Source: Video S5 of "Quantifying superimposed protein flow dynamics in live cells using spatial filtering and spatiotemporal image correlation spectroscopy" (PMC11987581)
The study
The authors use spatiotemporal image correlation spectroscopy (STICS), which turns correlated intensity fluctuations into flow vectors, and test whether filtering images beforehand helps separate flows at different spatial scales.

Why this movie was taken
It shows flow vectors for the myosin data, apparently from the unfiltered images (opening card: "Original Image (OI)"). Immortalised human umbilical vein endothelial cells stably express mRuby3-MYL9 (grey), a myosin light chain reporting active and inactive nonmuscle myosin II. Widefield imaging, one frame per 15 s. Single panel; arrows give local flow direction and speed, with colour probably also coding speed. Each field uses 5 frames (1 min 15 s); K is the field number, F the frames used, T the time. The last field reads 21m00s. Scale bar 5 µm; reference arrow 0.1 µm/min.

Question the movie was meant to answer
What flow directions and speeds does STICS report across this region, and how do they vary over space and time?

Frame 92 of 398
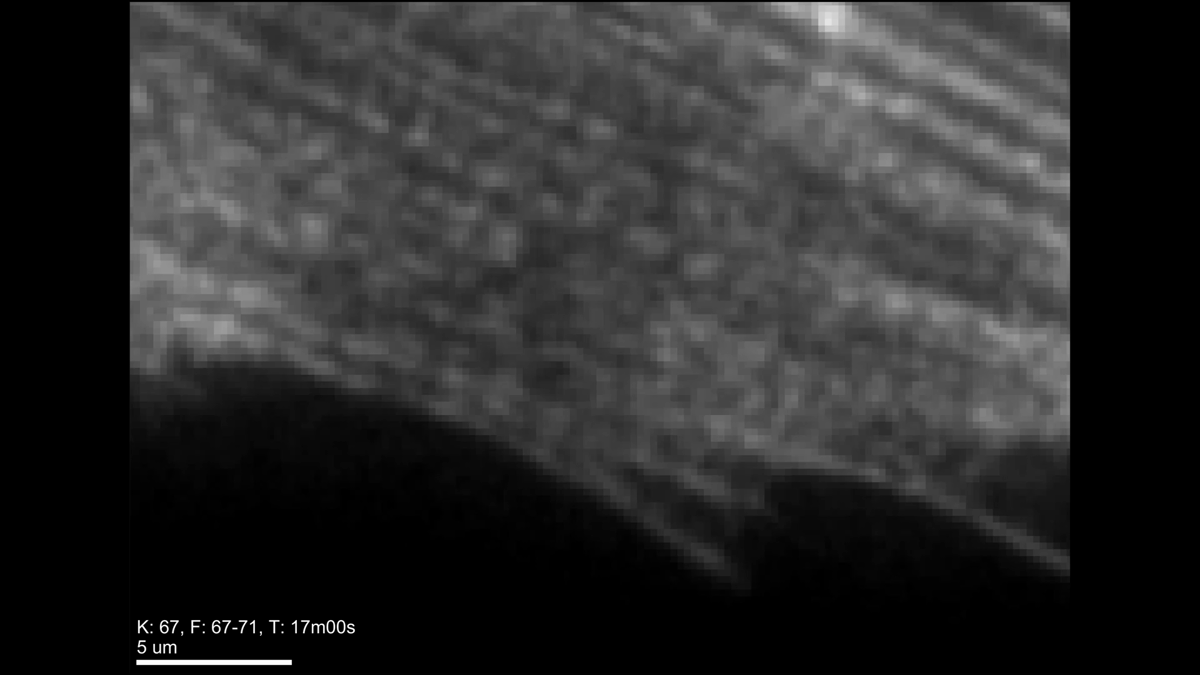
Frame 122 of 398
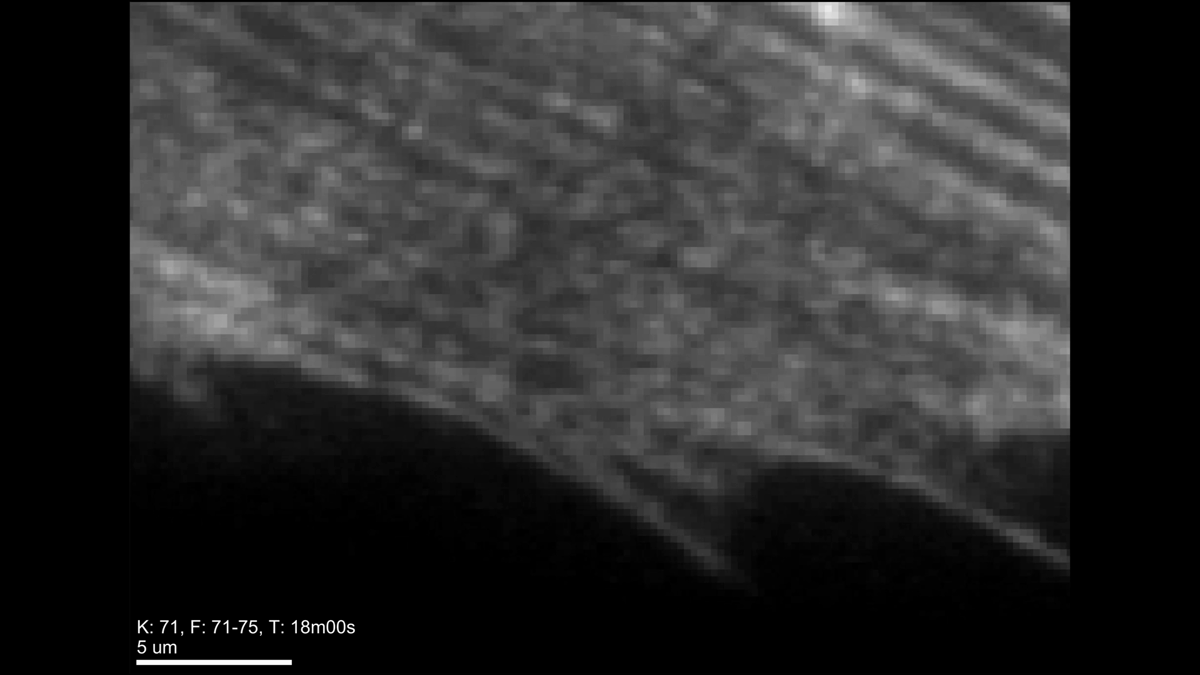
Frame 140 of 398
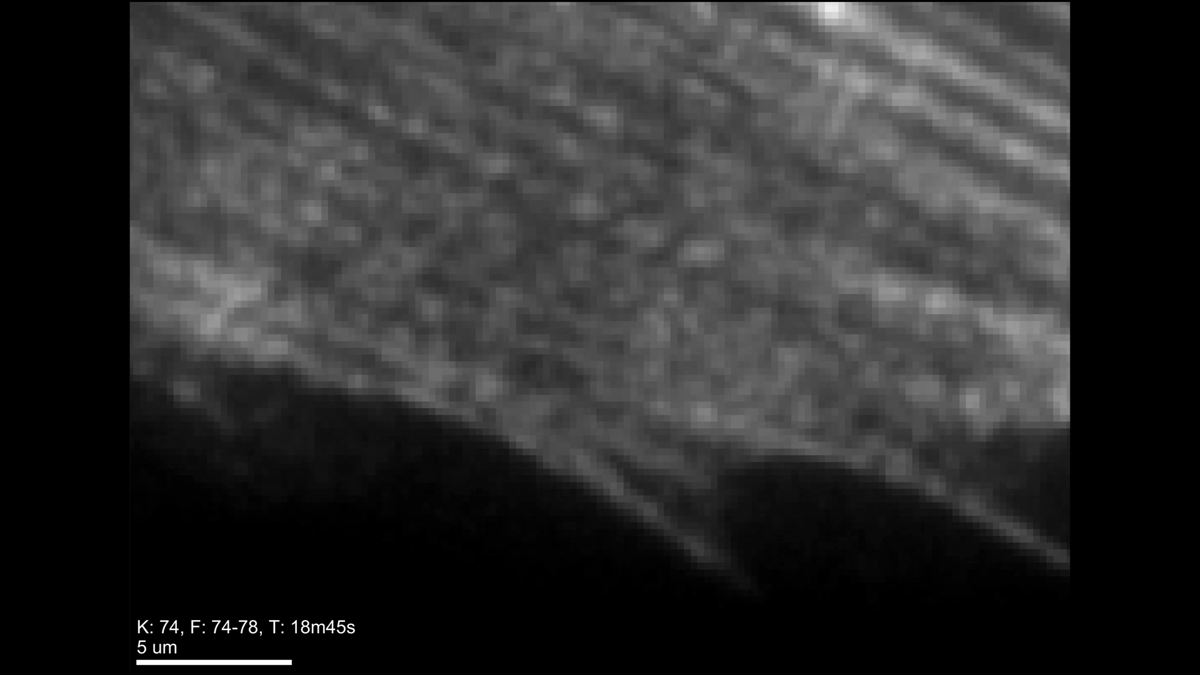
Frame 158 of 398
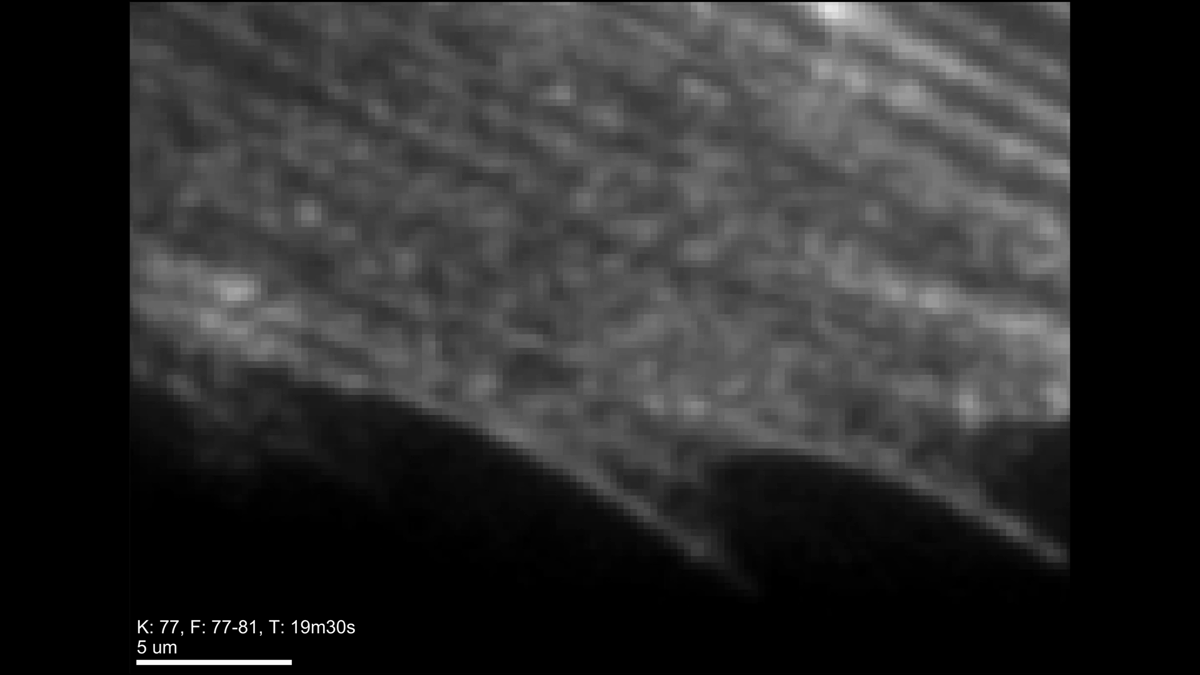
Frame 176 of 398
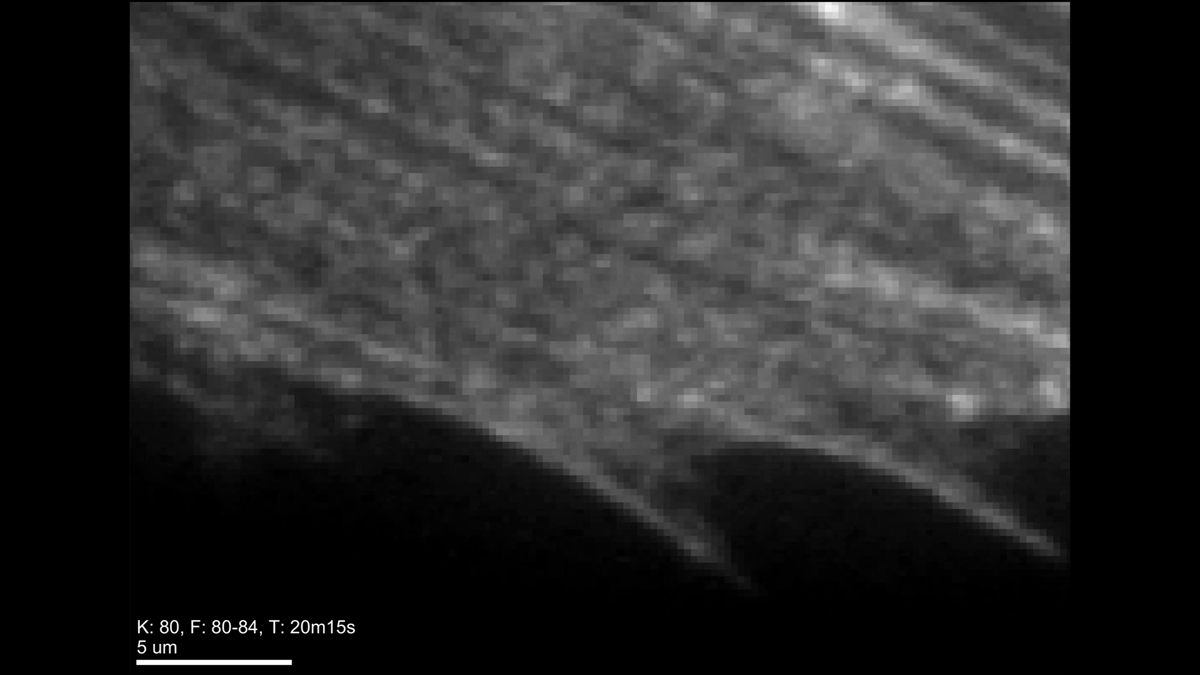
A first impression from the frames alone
Opposite brightness changes beside an extending and a retracting margin: myosin turnover or a change in cell thickness?. Seen: the edge patch ends about a quarter dimmer (18m00s to 21m00s), while meshwork inward of the retracting notch ends about a quarter brighter, with no visible stream between them. The dimming lies behind the stretch that extends a fringe, and the brightening behind the stretch that draws in. Known: widefield signal sums over depth, and MYL9 also marks unassembled motors. Inference: besides local disassembly and assembly, the cell may flatten behind a protrusion and thicken where the retracting web is gathered in. In that case the apparent redistribution would partly be a shape change. The notes considered turnover and focus tilt but not this pairing of brightness with edge movement.

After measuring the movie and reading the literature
Myosin brightness shifts sideways, loosely matching edge moves
In one endothelial cell, myosin signal fades at one part of the margin and rises at another over four minutes; this is real and already plotted by the authors, and the movie does not support cell flattening and thickening beside the moving edge as its main cause, although a partial contribution cannot be excluded.

The margin of this one endothelial cell does change brightness in opposite directions. Between 18m00s and 21m00s the edge patch at left loses 34% of its MYL9 signal and the mesh inward of the notch gains 33%. A box over the cell stays within 3% and nothing saturates. The first reader's numbers are, if anything, modest.

The decisive tests of cause, a volume marker or optical sectioning, cannot be run on this movie. What can be asked is whether brightness follows edge movement. In space it does so weakly: the strongest brightening sits behind a margin that moved about 0.05 um, and although mesh behind the fringe dims, the strongest dimming lies beside it. A naive correlation is significant (p 0.006), but columns are not independent and a circular-shift test gives p = 0.24. Timing is mixed. The mesh close behind the fringe fades fastest after the fringe stalls, and the notch mesh brightens on beside a nearly still edge; yet the deeper left mesh dims while the fringe advances.

Two further tests bear on mechanism. Tracked convergence of the mesh predicts a 3% change in the left and notch zones where about 30% is seen, with an imposed contraction recovered; in the far mesh it could explain most of a smaller rise. If only diffuse depth changed, puncta should keep their amplitude. They scale with the mean in 3 of 5 zones, including the left and notch meshes, but not clearly in the edge patch or right of the notch. In the patch the dim floor falls more than the puncta, and midway the notch mean had risen without its puncta, so diffuse signal or thickness may contribute.

I favour a change in local myosin content at about 60%; its mechanism is inferred. Edge-coupled thickness as main cause gets about 15%. No opened movie is an independent repeat: s007 is the same field and four show dendritic cells.

The source paper already shows the pattern. Figure 4C overlays start and end, with the left margin cyan, the mesh beside the notch magenta, and the fringe and retracted notches marked in the heterogeneity map; Figure 4D plots the wave. The authors attribute it to hexamers joining existing filaments. Edge pairing and thickness are not discussed in the passages read. Work on contraction networks uses a volume marker as control, the experiment needed here. The finding is real and already plotted; its new interpretation is not supported by the movie, though not excluded as a part.

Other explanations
1. Thickness change coupled to edge motion as the main cause: about 15%. For: dimming behind the fringe and deeper left-mesh dimming during its advance; widefield integrates depth; diffuse MYL9 is present; weak puncta scaling in 2 of 5 zones. Against: strongest brightening beside a static margin, late dimming just behind the fringe, pairing p 0.24, puncta scaling in the left and notch meshes. A partial contribution, especially in the edge patch, is not excluded.
2. In-plane gathering or stretching of mesh as the main cause: below 5% for the left and notch zones, where it accounts for about a tenth; it could explain most of the small rise in the far mesh. Transport of untracked diffuse molecules is not tested.
3. Focus tilt or illumination change: about 10%. For: sharpness varies frame to frame (5.4-7.2); a tilt can give opposite signs. Against: zones have different time courses, the edge patch rises then falls, stress fibres change only 5%, and contrast relative to the mean does not fall in the left mesh (0.094 to 0.101). No z data.
4. A Rac/Rho switch linking myosin loss to protrusion with delay: about 10%. Lagged correlations go that way (pooled r -0.38 at 75-90 s; fringe columns -0.42 at 60 s), but the fringe columns give +0.87 at the opposite 90 s lag, as two slow trends would.

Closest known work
Nearest: PMC11987581 (source, opened): same cell, same brightness redistribution, plotted and read as a myosin wave. Left as new: only the question of pairing with edge motion and of thickness, and here that pairing is not significant.
PMC13646499 (opened, passages): adherent U2OS cells with pulse- and wave-like Rho contraction-network activity in TIRF with a cytosolic volume marker, citing Graessl 2017 for myosin recruitment about 40 s after Rho. Same kind of subcellular pulses and the control missing here; differs in cell type and GEF-H1 stimulation.
PMC4766498 (opened, passages): fibroblast protrusion with falling RhoA and weaker lamellar actin bundles; same expected direction, differs in marker, stimulus and cell.
PMC3688894 (opened, passages): endothelial protrusion needs restrained myosin contractility; no local live myosin time course in passages read.
PMC7710677 and PMC8942371 (openings only, not opened): Rho contraction pulses; Rac/Rho timing around protrusion and retraction.

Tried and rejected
Display rescaling, saturation and global bleaching: rejected by opposite signs and a cell box mean within 3%. Pairing along the margin: naive p 0.006, circular-shift p 0.24. Lagged correlation of edge speed and intensity: trend-dominated. Mesh convergence: too small in the left and notch zones, with a working positive control, but not in the far mesh. An earlier coarse displacement map showed nearly uniform drift, each component below 1 um. Haze-only model: rejected as sole cause in 3 of 5 zones, not in the edge patch or right of the notch. The five openings did not include the whole-cell myosin movie (S3); folders in /data that I had not opened were not used.

